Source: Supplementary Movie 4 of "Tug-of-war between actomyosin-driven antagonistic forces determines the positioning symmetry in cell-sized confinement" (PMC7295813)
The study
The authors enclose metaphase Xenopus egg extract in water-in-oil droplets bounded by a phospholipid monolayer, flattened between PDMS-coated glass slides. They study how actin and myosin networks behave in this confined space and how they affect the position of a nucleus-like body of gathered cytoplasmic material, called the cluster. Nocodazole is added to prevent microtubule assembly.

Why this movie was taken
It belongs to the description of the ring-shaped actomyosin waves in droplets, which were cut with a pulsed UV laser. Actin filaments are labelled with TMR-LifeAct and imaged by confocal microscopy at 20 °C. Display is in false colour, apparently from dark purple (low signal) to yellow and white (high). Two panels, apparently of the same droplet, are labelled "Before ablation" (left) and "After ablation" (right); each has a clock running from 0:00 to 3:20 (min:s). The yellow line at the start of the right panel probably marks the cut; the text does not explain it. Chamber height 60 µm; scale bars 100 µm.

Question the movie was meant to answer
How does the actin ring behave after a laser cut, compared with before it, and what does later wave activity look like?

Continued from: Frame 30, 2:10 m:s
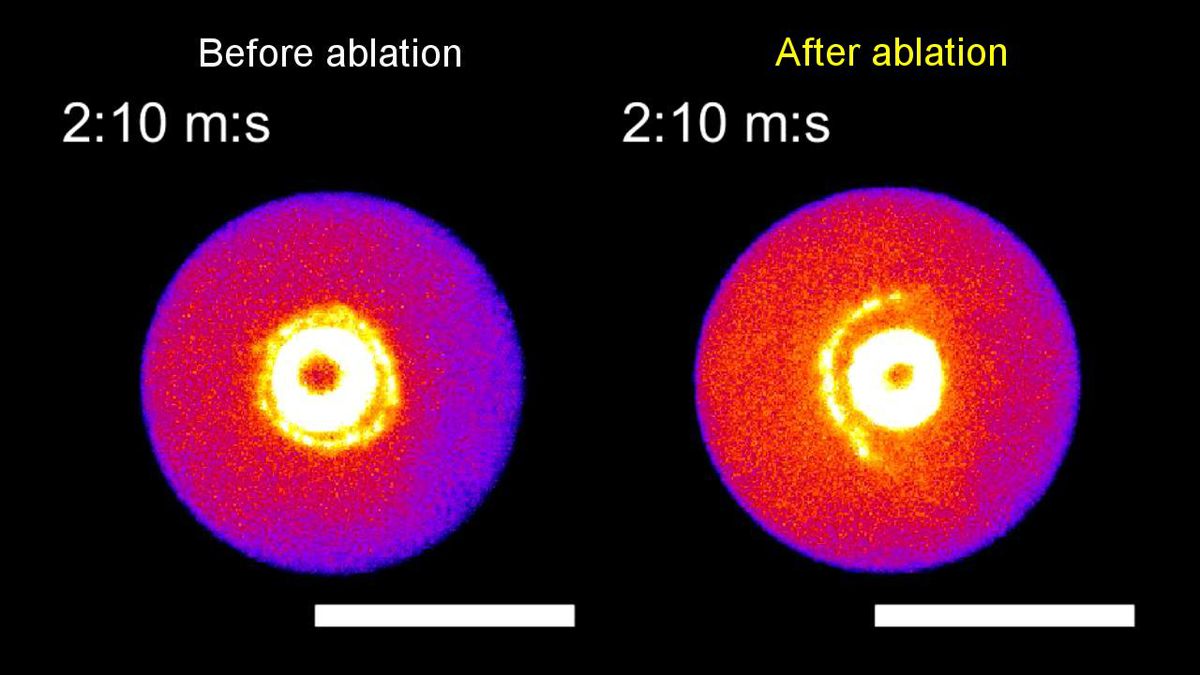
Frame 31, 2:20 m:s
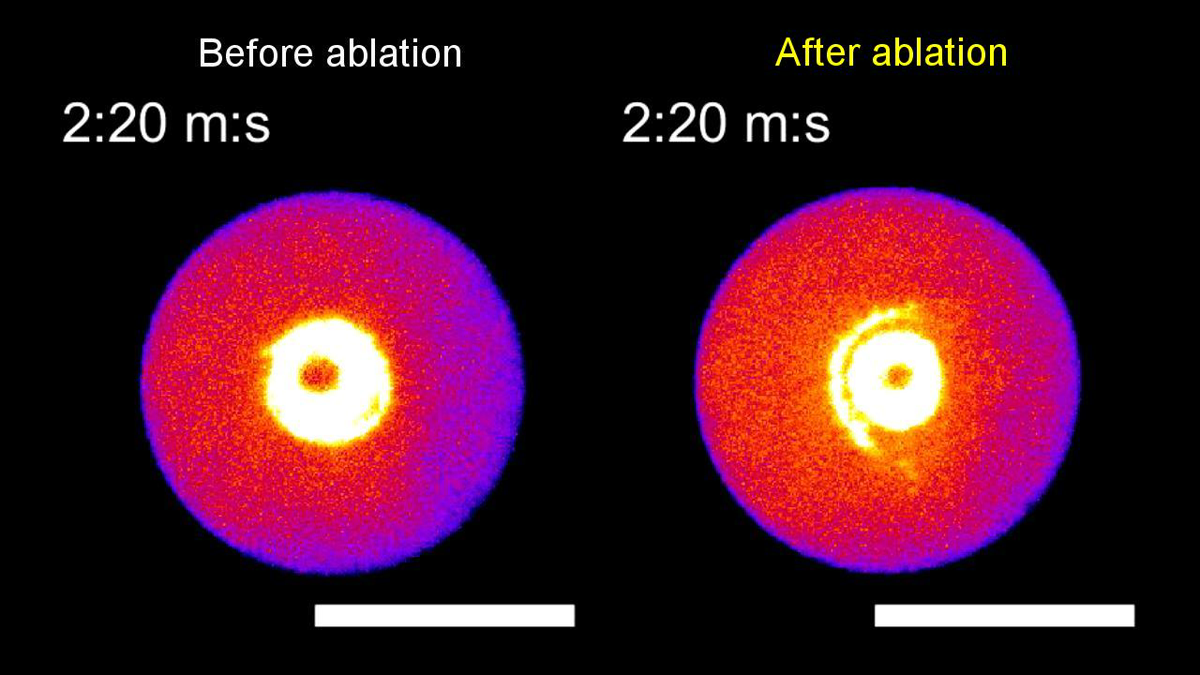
The second wave finishes its inward sweep in the uncut droplet, where the clumpy ring fuses with the cluster's shell into one saturated collar about 48 µm across. Its outer edge moves in only about 3–4 µm. The size matches the collar left by the first wave, so each cycle seems to deliver its actin to the cluster and then jam there. A narrow seam remains toward the dim side. The uncut cytoplasm brightens everywhere at once in this step, which is more likely an imaging change than new filaments.

The cut droplet's arc slows too, moving in about 4 µm opposite the cut after 7 µm before, as it comes within a few micrometres of the shell and meets it in places. Slowing near the cluster therefore needs no closed ring. Beyond one end, a faint streak of actin condenses about 35–42 µm from the cluster centre, possibly network nearer the damaged side joining late. Directly facing the cut only the faintest wisps show above the diffuse signal, and no ring.

The cut droplet's cluster stops drifting and stays off-centre. Weaker drag from the slowing arc could explain this, but contact has not visibly pushed it farther.

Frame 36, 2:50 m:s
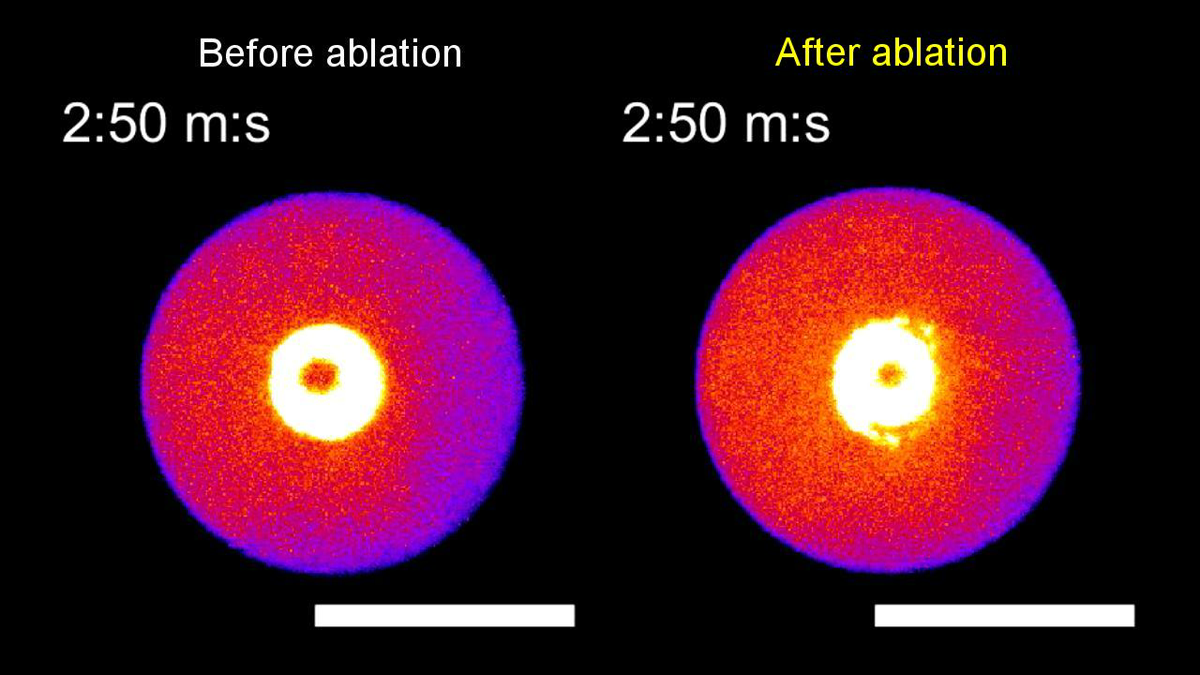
The second wave is absorbed in both droplets, and in the cut one the cluster drifts back to near the droplet centre. The uncut collar fills its seam and tightens slowly, from about 48 to 45 µm across, repeating the end of the first wave. The cut droplet's half-ring fuses with the shell opposite the cut within 10 s, yet its outer edge advances only about 1 µm. Over the full 30 s the cluster core moves about 3 µm toward that side, so much of the gap closes from the cluster's side.

The off-centre position at 2:20 was therefore transient. Once joined to the shell, the arc may pull on the cluster directly. Alternatively, late network may push it back, because faint fragments flanking the cut sector contract inward and dock as lumps, one well round toward the cut. Directly facing the cut, sparse wisps also condense, one about 40 µm from the cluster centre at 2:40. Contraction near the damaged side is thus delayed and sparse, not abolished, although no continuous ring forms there. No third wave is visible.

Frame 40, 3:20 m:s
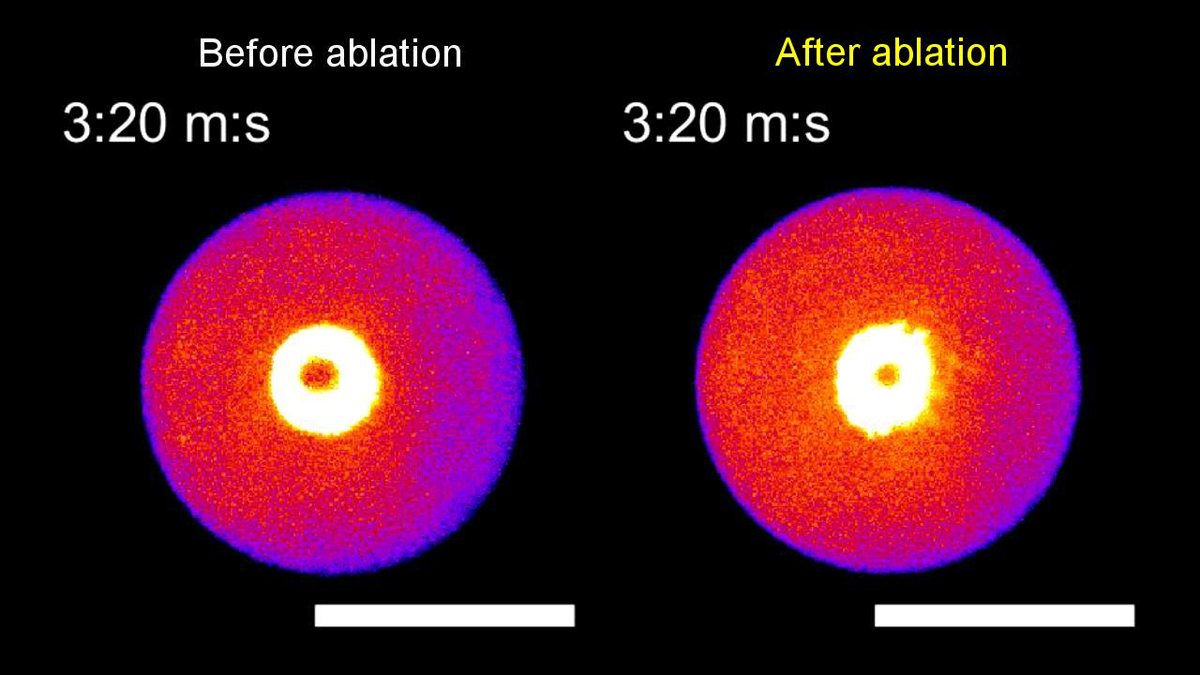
Both clusters squeeze in the actin just delivered, and the uncut droplet launches a third wave. Its shell tightens evenly from about 45 to 42 µm across, under 0.1 µm/s in edge movement, much as it did after the first wave. At 3:20 a very faint band of actin rises above background around its outer cytoplasm, about 55–62 µm from the centre, with the signal at the very edge falling. It closely repeats the start of the second wave, roughly 1 min 50 s earlier, so the cycle keeps a regular period.

In the cut droplet, the lumps that docked beside the cut sector sink into the shell, leaving it slightly irregular. The core drifts about 2 µm farther from the cut by 3:10 and then returns by about 1 µm, ending near the droplet centre.

Faint wisps of actin persist facing the cut, the nearest moving in to about 25 µm from the cluster centre. They suggest that filaments are condensing there late, or are being drawn in from the flanks, but they are not a ring. No third arc is detectable in the cut droplet yet, so whether its next wave would close on the cut side remains untested.

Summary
Filaments assemble throughout the egg cytoplasm, and myosin, unlabelled here, presumably draws them inward as rings while turnover rebuilds the network. Nocodazole blocks microtubule assembly, so microtubules should not be needed. At 0:00, uncut actin forms a patchy, nearly complete ring around the cluster. After ablation the ring is open facing the cut. Both contract and reach the cluster by about 0:20. The open ring's gap stays about 35 µm wide as the ring shrinks, so its opening widens from about 50° to 70°. The actin compacts into the cluster's shell by 0:50, then the network enters a quiet phase.

A second wave emerges around 1:30. In the uncut record it is a faint band near the droplet boundary that travels inward at about 1 µm/s, becomes a nearly complete ring and joins the shell by 2:20. After the cut it forms a half-ring opposite the cut, which contracts and docks by about 2:30. Meanwhile the cluster moves about 6–7 µm toward the cut (1:30–2:10), then mostly returns. Sparse fragments beside and facing the cut arrive late. At 3:20 a third wave is just starting in the uncut record, with none detectable after the cut.

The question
The cut ring keeps contracting inward as an open arc, on nearly the same schedule as the uncut ring, and its gap does not heal (0:00–0:20). Ring closure is therefore not required for contraction. The widening angle indicates that the arc also shortens along itself. The second wave returns about 2 min after the first, against about 1 min 55 s uncut, but remains one-sided, with no continuous ring facing the cut (1:40–2:20). Late fragments flank that sector by 2:50, and faint wisps persist there to 3:20.

The movie answers clearly how this ring behaves, but only partly what later activity looks like. It shows one cut and one later wave, and the cut side was already dim. Fast recoil before the first post-cut frame and eventual recovery remain unresolved.

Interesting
First, the cluster shifts toward the cut as the half-ring approaches (1:30–2:10), then back as the arc docks (2:20–2:50). Moving cytosol may push it, with direct pulling after contact. Yet in a published model of similar droplets, drag on a network attached to the aggregate draws it toward the side with more network (PMC7173961), the opposite direction. In a second cut droplet from the same study the cluster also moves about 3 µm while a later one-sided arc forms and approaches, but a similar shift accompanies a wave before its cut. The motion is clear, its cause uncertain. Tracer beads and cuts at other angles could test this.

Second, the next wave nearly keeps its timing but loses a sector, although diffuse LifeAct signal is present there. Contraction may be triggered locally, with the laser leaving disconnected network or damaged proteins behind. I am moderately confident that the cut contributes, since the uncut wave forms all round despite the same dim side. Longer movies, sham exposures and cuts between waves would separate these causes.

Third, the uncut second wave starts close to the boundary and covers about 30 µm at a nearly steady 0.9–1.2 µm/s before slowing at the cluster (1:30–2:10). This fits waves reported to start at the boundary (PMC13639344), and is not what contraction with speed simply proportional to distance would give. It rests on few, coarsely timed frames. Faster imaging with velocity mapping, labelled myosin and graded myosin inhibition could test it.

